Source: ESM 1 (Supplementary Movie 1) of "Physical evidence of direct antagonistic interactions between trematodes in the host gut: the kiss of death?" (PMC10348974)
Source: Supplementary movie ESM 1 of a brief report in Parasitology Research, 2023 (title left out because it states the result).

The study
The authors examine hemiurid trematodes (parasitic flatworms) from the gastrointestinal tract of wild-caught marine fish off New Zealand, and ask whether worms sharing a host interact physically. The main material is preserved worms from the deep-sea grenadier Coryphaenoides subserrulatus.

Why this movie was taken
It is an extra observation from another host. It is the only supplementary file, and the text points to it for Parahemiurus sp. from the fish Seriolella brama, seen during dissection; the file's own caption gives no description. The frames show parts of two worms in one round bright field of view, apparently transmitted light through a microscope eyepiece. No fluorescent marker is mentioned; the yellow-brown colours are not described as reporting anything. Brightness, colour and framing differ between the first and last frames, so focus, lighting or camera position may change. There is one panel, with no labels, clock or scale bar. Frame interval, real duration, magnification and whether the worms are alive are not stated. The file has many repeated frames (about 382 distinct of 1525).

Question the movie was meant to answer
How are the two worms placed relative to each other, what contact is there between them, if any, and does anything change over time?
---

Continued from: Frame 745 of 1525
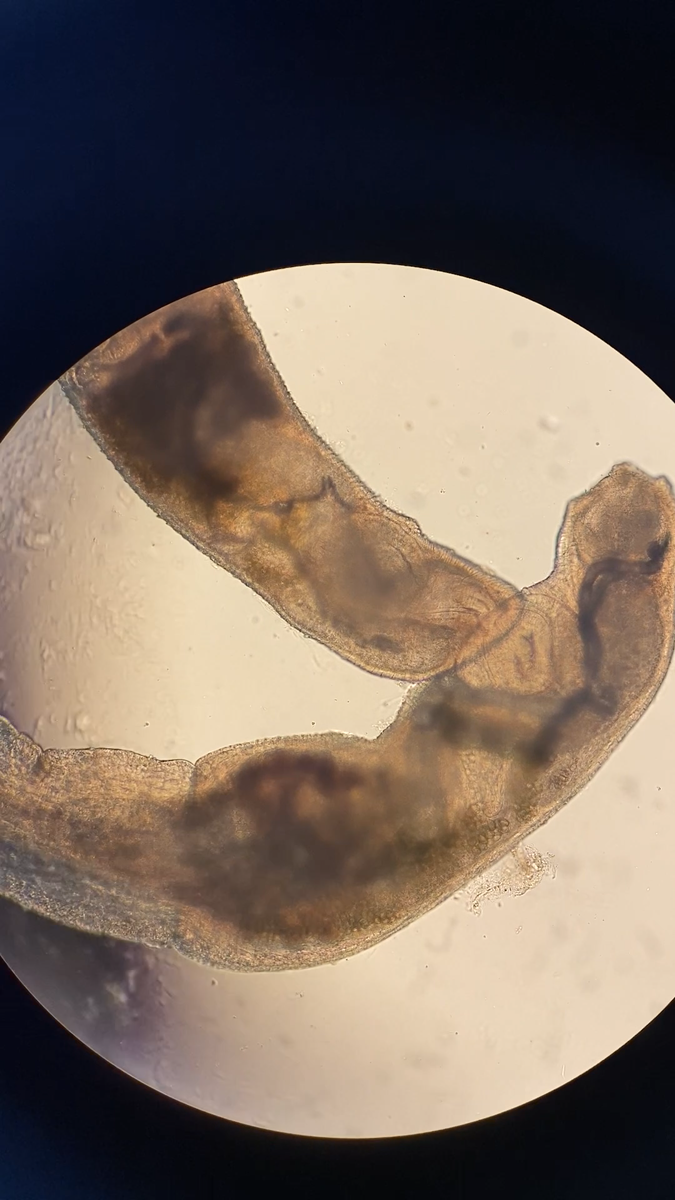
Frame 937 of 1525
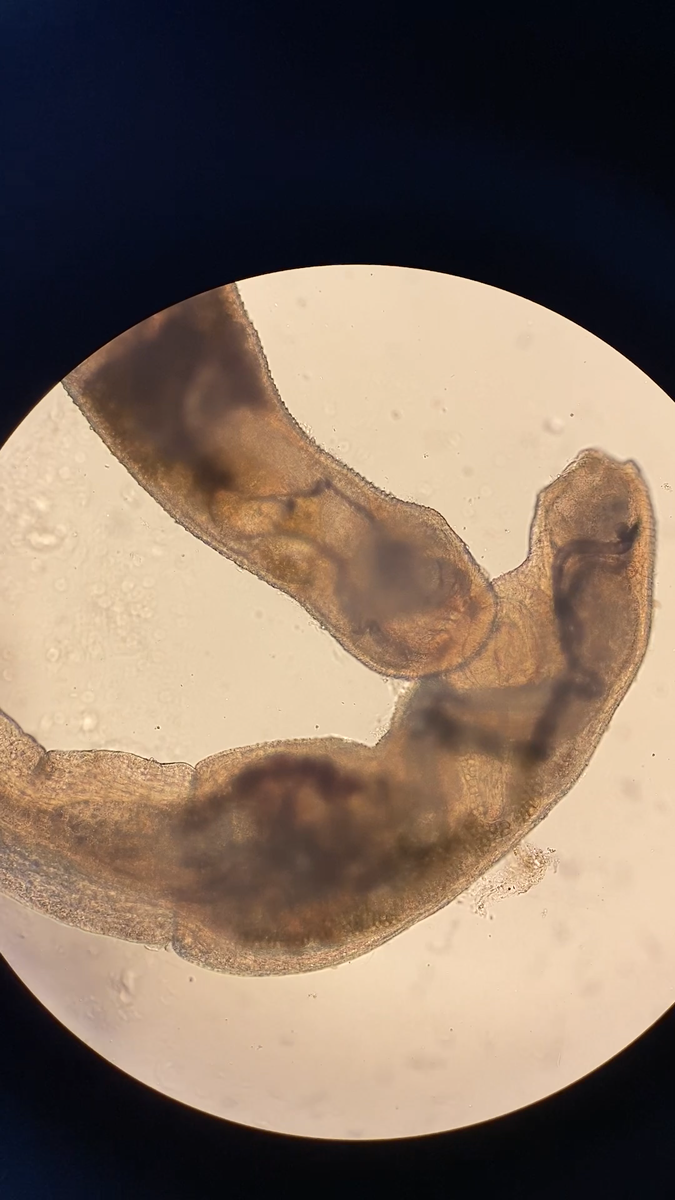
The upper worm's forebody actively contracts, the clearest sign so far that this worm is alive. First comes another joint stroke: both forebodies retreat and return, and the stretch from forked line to tip shortens by about a tenth before recovering. Then, late in the interval, the upper worm's front end shortens and swells, while the body behind narrows to a waist. The swollen shoulder and the round, sucker-like organ move forward relative to the forked line as the tip draws back, and the dark strand between line and organ lengthens. Longitudinal muscle shortening the tip while circular muscle squeezes the waist would explain these opposite changes; drift, flow or refocusing would not.

The lower worm's forebody then swings inward with the retreating tip, by nearly half its terminal sucker's width. In both strokes the tip's shortening runs slightly ahead of the lower worm's front end, and the part beside the contact moves before that free end does. The ecsoma junction and loose material stay nearly put. This order suggests that the upper worm pulls its neighbour through a held contact, stronger support for attachment than before. The gap between tip and sinuous cord changes by up to about a quarter and recovers, so the coupling has some give. The lower worm might still have bent by itself, or been dragged by friction, because no sealed sucker rim is resolved and nothing tears free.

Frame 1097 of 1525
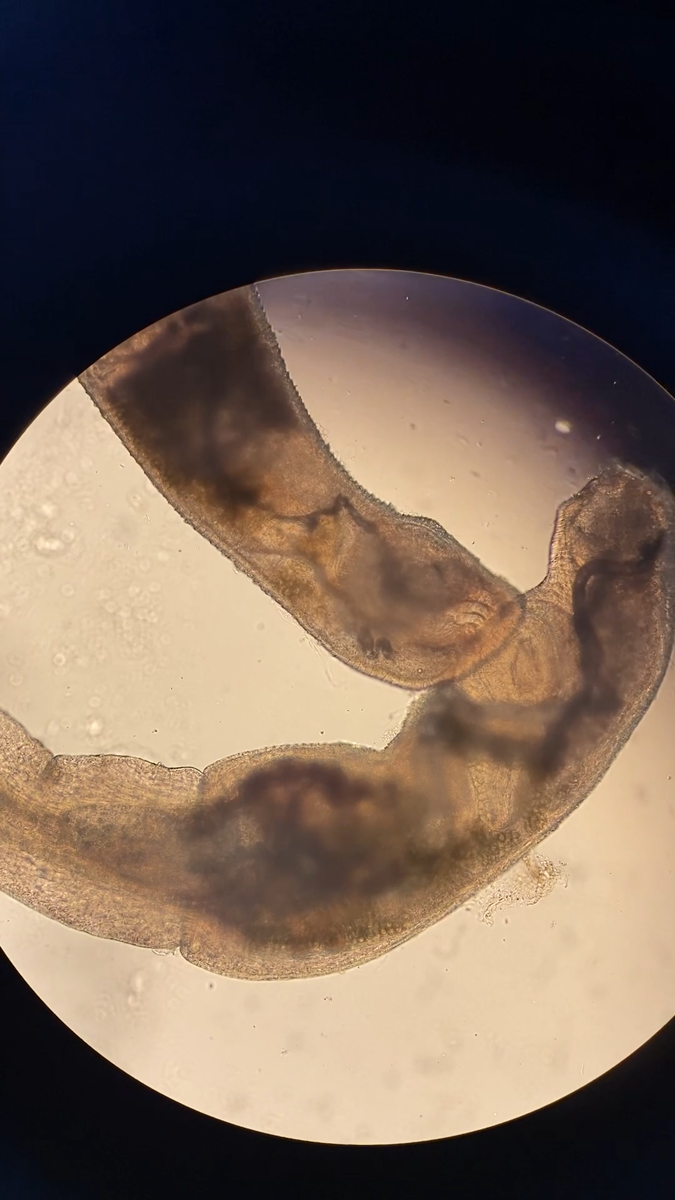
The upper worm's forebody now relaxes and extends again, reversing much of its contraction. The pull continues a little longer before it lets go; then the small bulge on the outer margin falls back somewhat toward the forked line, while the tip beyond it lengthens and its swollen shoulder partly flattens. Circular muscle squeezing the front while longitudinal muscle relaxes would do this; its trunk also edges forward.

The lower worm's forebody first goes a little further in, then swings outward together with the tip, and just before the end both begin to turn inward again. The ecsoma junction and loose material shift only slightly. The coupling therefore works both ways, which fits a held contact, but an extending tip could simply push its neighbour outward, so this phase tests grip less than the earlier pull.

Stacked arcs in the tip facing an oval loop in the lower worm sharpen as the pair extends, although the ecsoma junction does not, so this tissue is probably returning to the focal plane. The arcs and loop could be sucker muscle or tegument gathered by suction, but the seal itself remains unresolved.

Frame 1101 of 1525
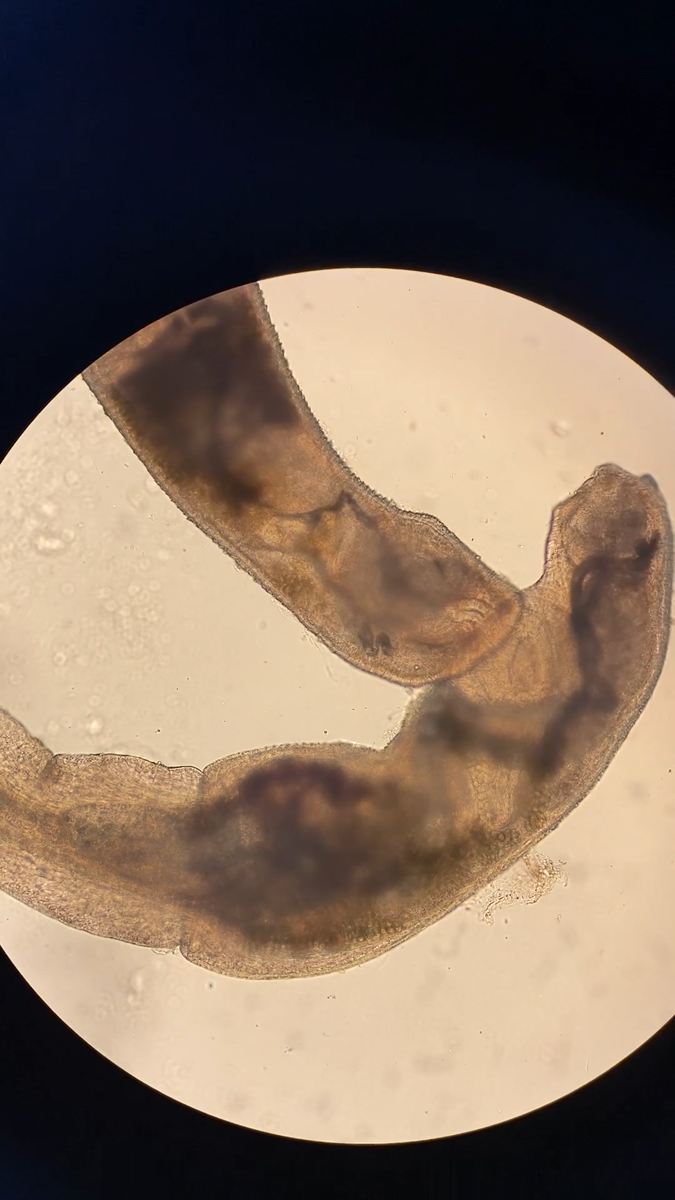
The pair changes very little over this short interval, but the slight inward turn already under way continues: the upper worm's tip creeps back and the lower worm's front end creeps in by the same tiny amount, while the ecsoma junction stays still. The stacked arcs and facing oval loop remain in place on either side of the contact. So small a step adds no new test of grip.

The shadow has cleared from the lower worm's front end, showing that its terminal organ is free of the neighbour. The tip carries two low projections with a shallow dip between them, probably the lips of the oral sucker seen from the side, with the rounded muscular body of the sucker behind. The dark had hidden them at the start of the interval, so this is not the sucker opening. The lower worm's mouth therefore takes no part in the contact, which lies farther back, where its ventral sucker would be expected, though a sealed rim is still not visible.

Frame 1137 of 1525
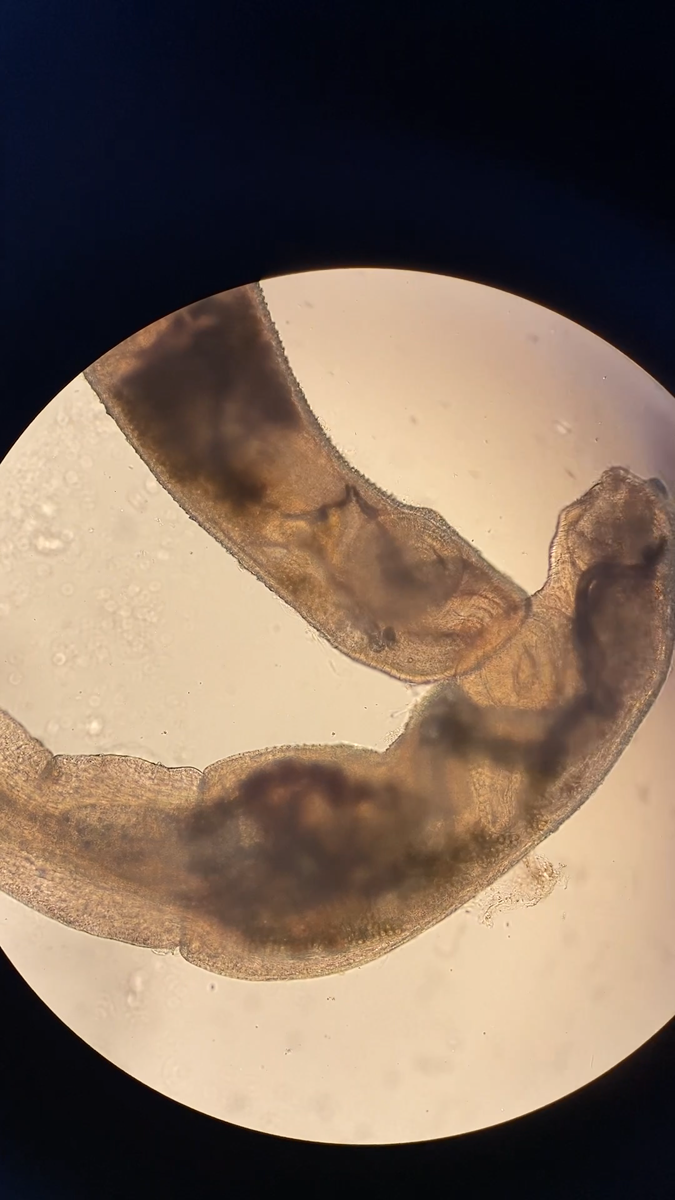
The pair completes another inward stroke and starts back out. For the first half of the interval the lower worm's front end swings further in and the upper worm's tip stays drawn back; then both move outward, and by the end the stretch from forked line to tip is a few percent longer than at the start. The ecsoma junction stays put. Longitudinal muscle contracting and then relaxing would do this, in either worm or both.

The gap between the upper worm's tip and the sinuous cord narrows as the lower worm swings in. Here the neighbour's bending may contribute, pressing toward the tip instead of only being pulled by it. The tip does not slip off, which fits a grip, but this stroke adds little to the evidence from earlier pulling.

Curved lines show around the upper worm's round organ, as expected of a muscular sucker wall. The lower worm's oval loop blurs at the height of the stroke while the ecsoma stays equally sharp, so the contact tissue is probably moving out of the focal plane. Its narrower look therefore cannot be read as a sucker closing, and the seal remains unseen.

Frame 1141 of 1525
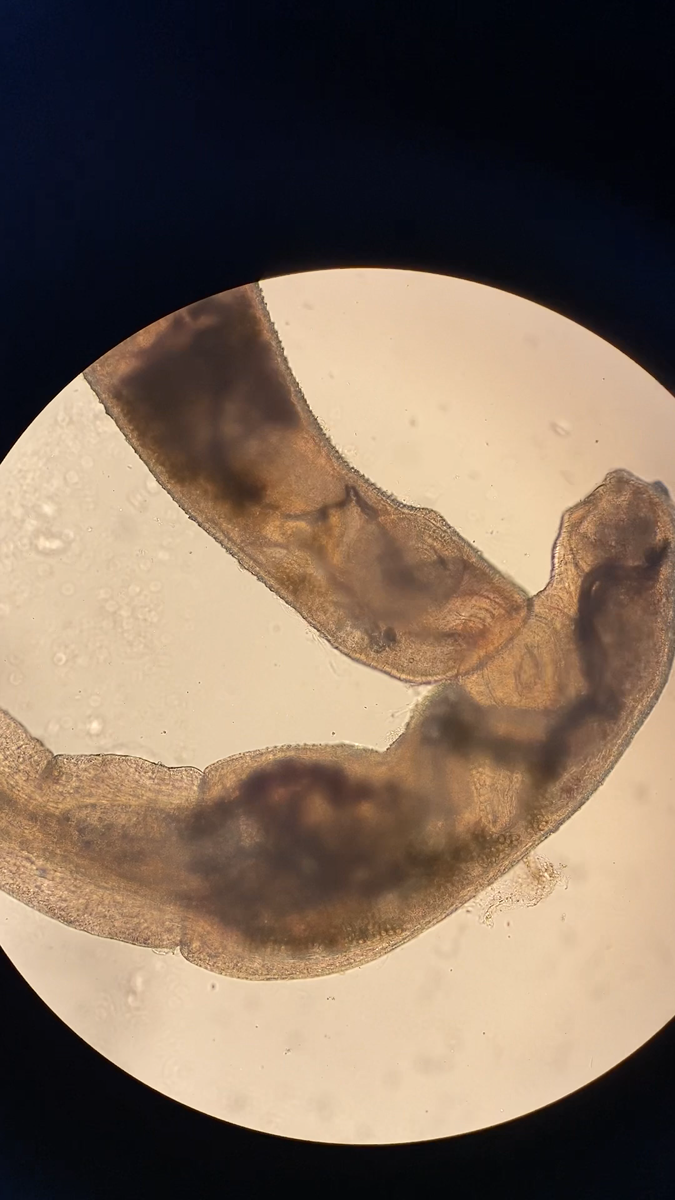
The lower worm's front end tips very slightly further outward, continuing the return from the last inward stroke, and the notch between it and the upper worm's tip opens a little. The terminal sucker and the sinuous cord move most, the tip less, and the forked line and ecsoma junction not at all. Relaxing longitudinal muscle on the concave side would do this, though an extending upper tip could help. With no pull across the contact, grip is not tested further.

The lower worm's oval loop now looks broader again, with finer nested lines around it, as the tissue comes back into focus. This supports reading its earlier narrowing as optical. Nested curves facing the stacked arcs in the upper worm's tip could be sucker muscle, or tegument drawn into folds by suction; a sealed rim is still not resolved.

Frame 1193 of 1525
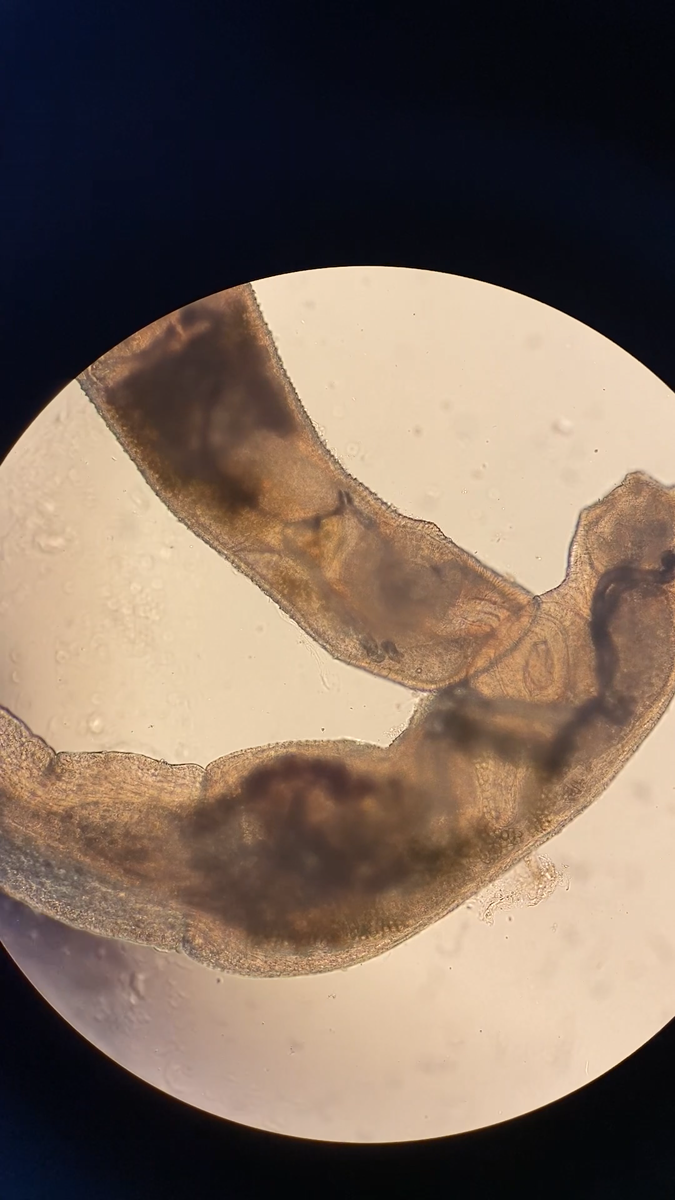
The pair stays joined while the lower worm's forebody straightens further outward. Its terminal sucker moves most, the sinuous cord less and the upper worm's tip less still, while the ecsoma junction and the loose material stay put. This gradient fits a bend opening along the forebody as concave-side longitudinal muscle relaxes. It completes the outward return already under way, mostly in the first half of the interval, after which both worms nearly hold.

The upper worm's tip is carried outward while its trunk and forked line shift mainly sideways, lengthening the stretch between them by about 4%. Its shoulder also lies flatter. A tip held by a sucker would be drawn out this way, but a worm extending by circular muscle could push its neighbour outward, so this return stroke does not prove grip.

The facing oval loop keeps its place near the tip, with a sharper inner slit as it comes into focus; no sealed rim or release is visible.

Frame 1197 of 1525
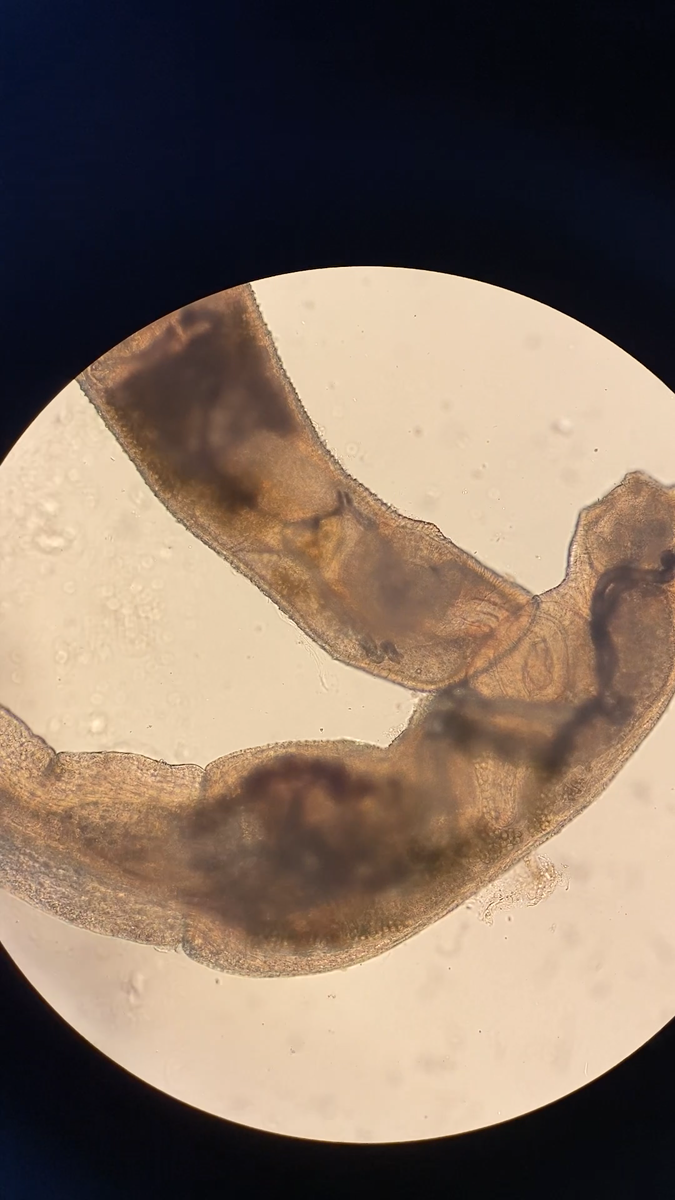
Both worms hold still over this short interval, so the outward straightening of the lower worm's forebody has paused. The terminal sucker, sinuous cord and upper worm's tip keep their places, and so do the forked line and the facing oval loop. The muscles are probably just holding posture after that movement. With no pull across the contact, the pause neither strengthens nor weakens the case for a sucker grip.

The shadow beside the lower worm's hind part has cleared, which changes the contrast there but not the tissue. The wall looks finely serrated in front of the notched junction and smoother, with gentle undulations, behind it. In many hemiurids the body tegument is ridged and the ecsoma's is not, so this supports reading the hind part as an extended ecsoma. Darker tissue tapers from the dense mass across the junction, possibly gut or uterus entering the ecsoma, and it shows no movement.

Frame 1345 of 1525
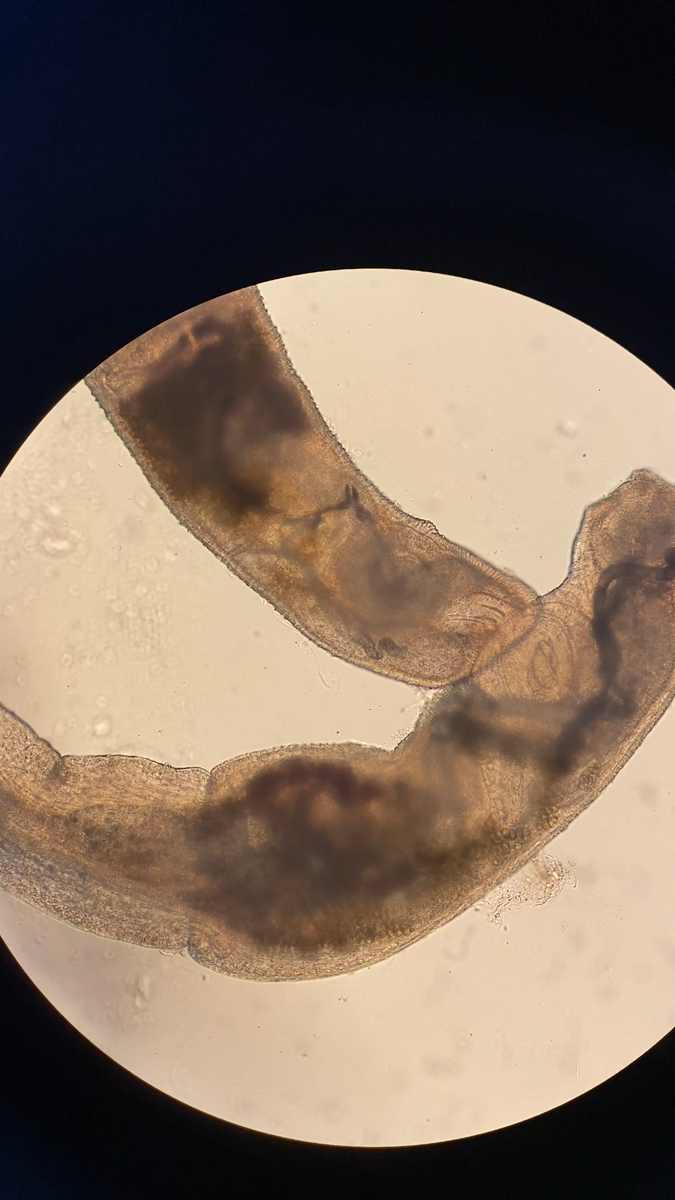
The upper worm draws its tip back again and re-extends, and this time its neighbour yields much less. Around the first third of the interval the stretch from forked line to tip shortens by about a tenth and the tip rounds up; it then recovers fully and the pair holds. The lower worm's forebody beside the contact shifts inward a shorter way, its terminal sucker hardly at all, and the ecsoma junction stays put. Bending of the lower worm cannot easily explain a tip that retreats farther than its neighbour moves, so the upper worm's own longitudinal muscle is the likelier driver.

The gap between the tip's margin and the sinuous cord widens by about a sixth at the height of the stroke, then returns to its earlier size. A tip held by a stretchy sucker would pull away like this and spring back to the same place, which supports a hold. A tip that slid a little over the surface and crept forward again would look much the same.

The oval loop blurs while the tip is drawn back and returns afterwards, with no matching change at the ecsoma, so it probably leaves the focal plane and shows no sucker opening or closing. A sealed rim remains unseen.

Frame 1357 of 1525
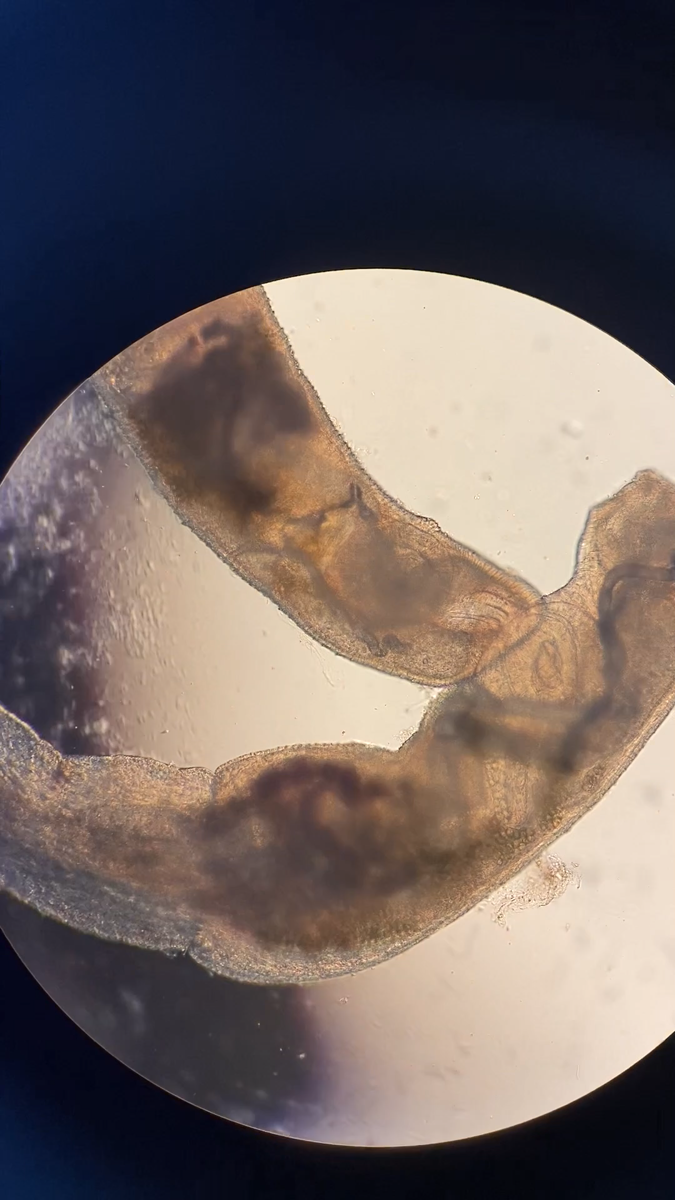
Both worms essentially hold posture over this short interval. The upper worm's forked line and tip, and the lower worm's terminal sucker, sinuous cord and ecsoma junction, all shift together by a similar tiny amount, so this is probably drift of the view and not muscle contracting. The upper worm's tip neither slides nor pulls, and the facing arcs and oval loop keep their form, so the pause does not test grip further.

Light becoming oblique around the ecsoma makes its outer layer stand out as granular and finely streaked on the convex side, probably tegument with muscle beneath. The dense mass in front of the junction stays dark, as expected of light-absorbing eggs or gut contents. Small particles beside the ecsoma also stay nearly in place, which hints that no strong current is running here now, although they could be stuck to the glass; this says nothing about flow during earlier movements.

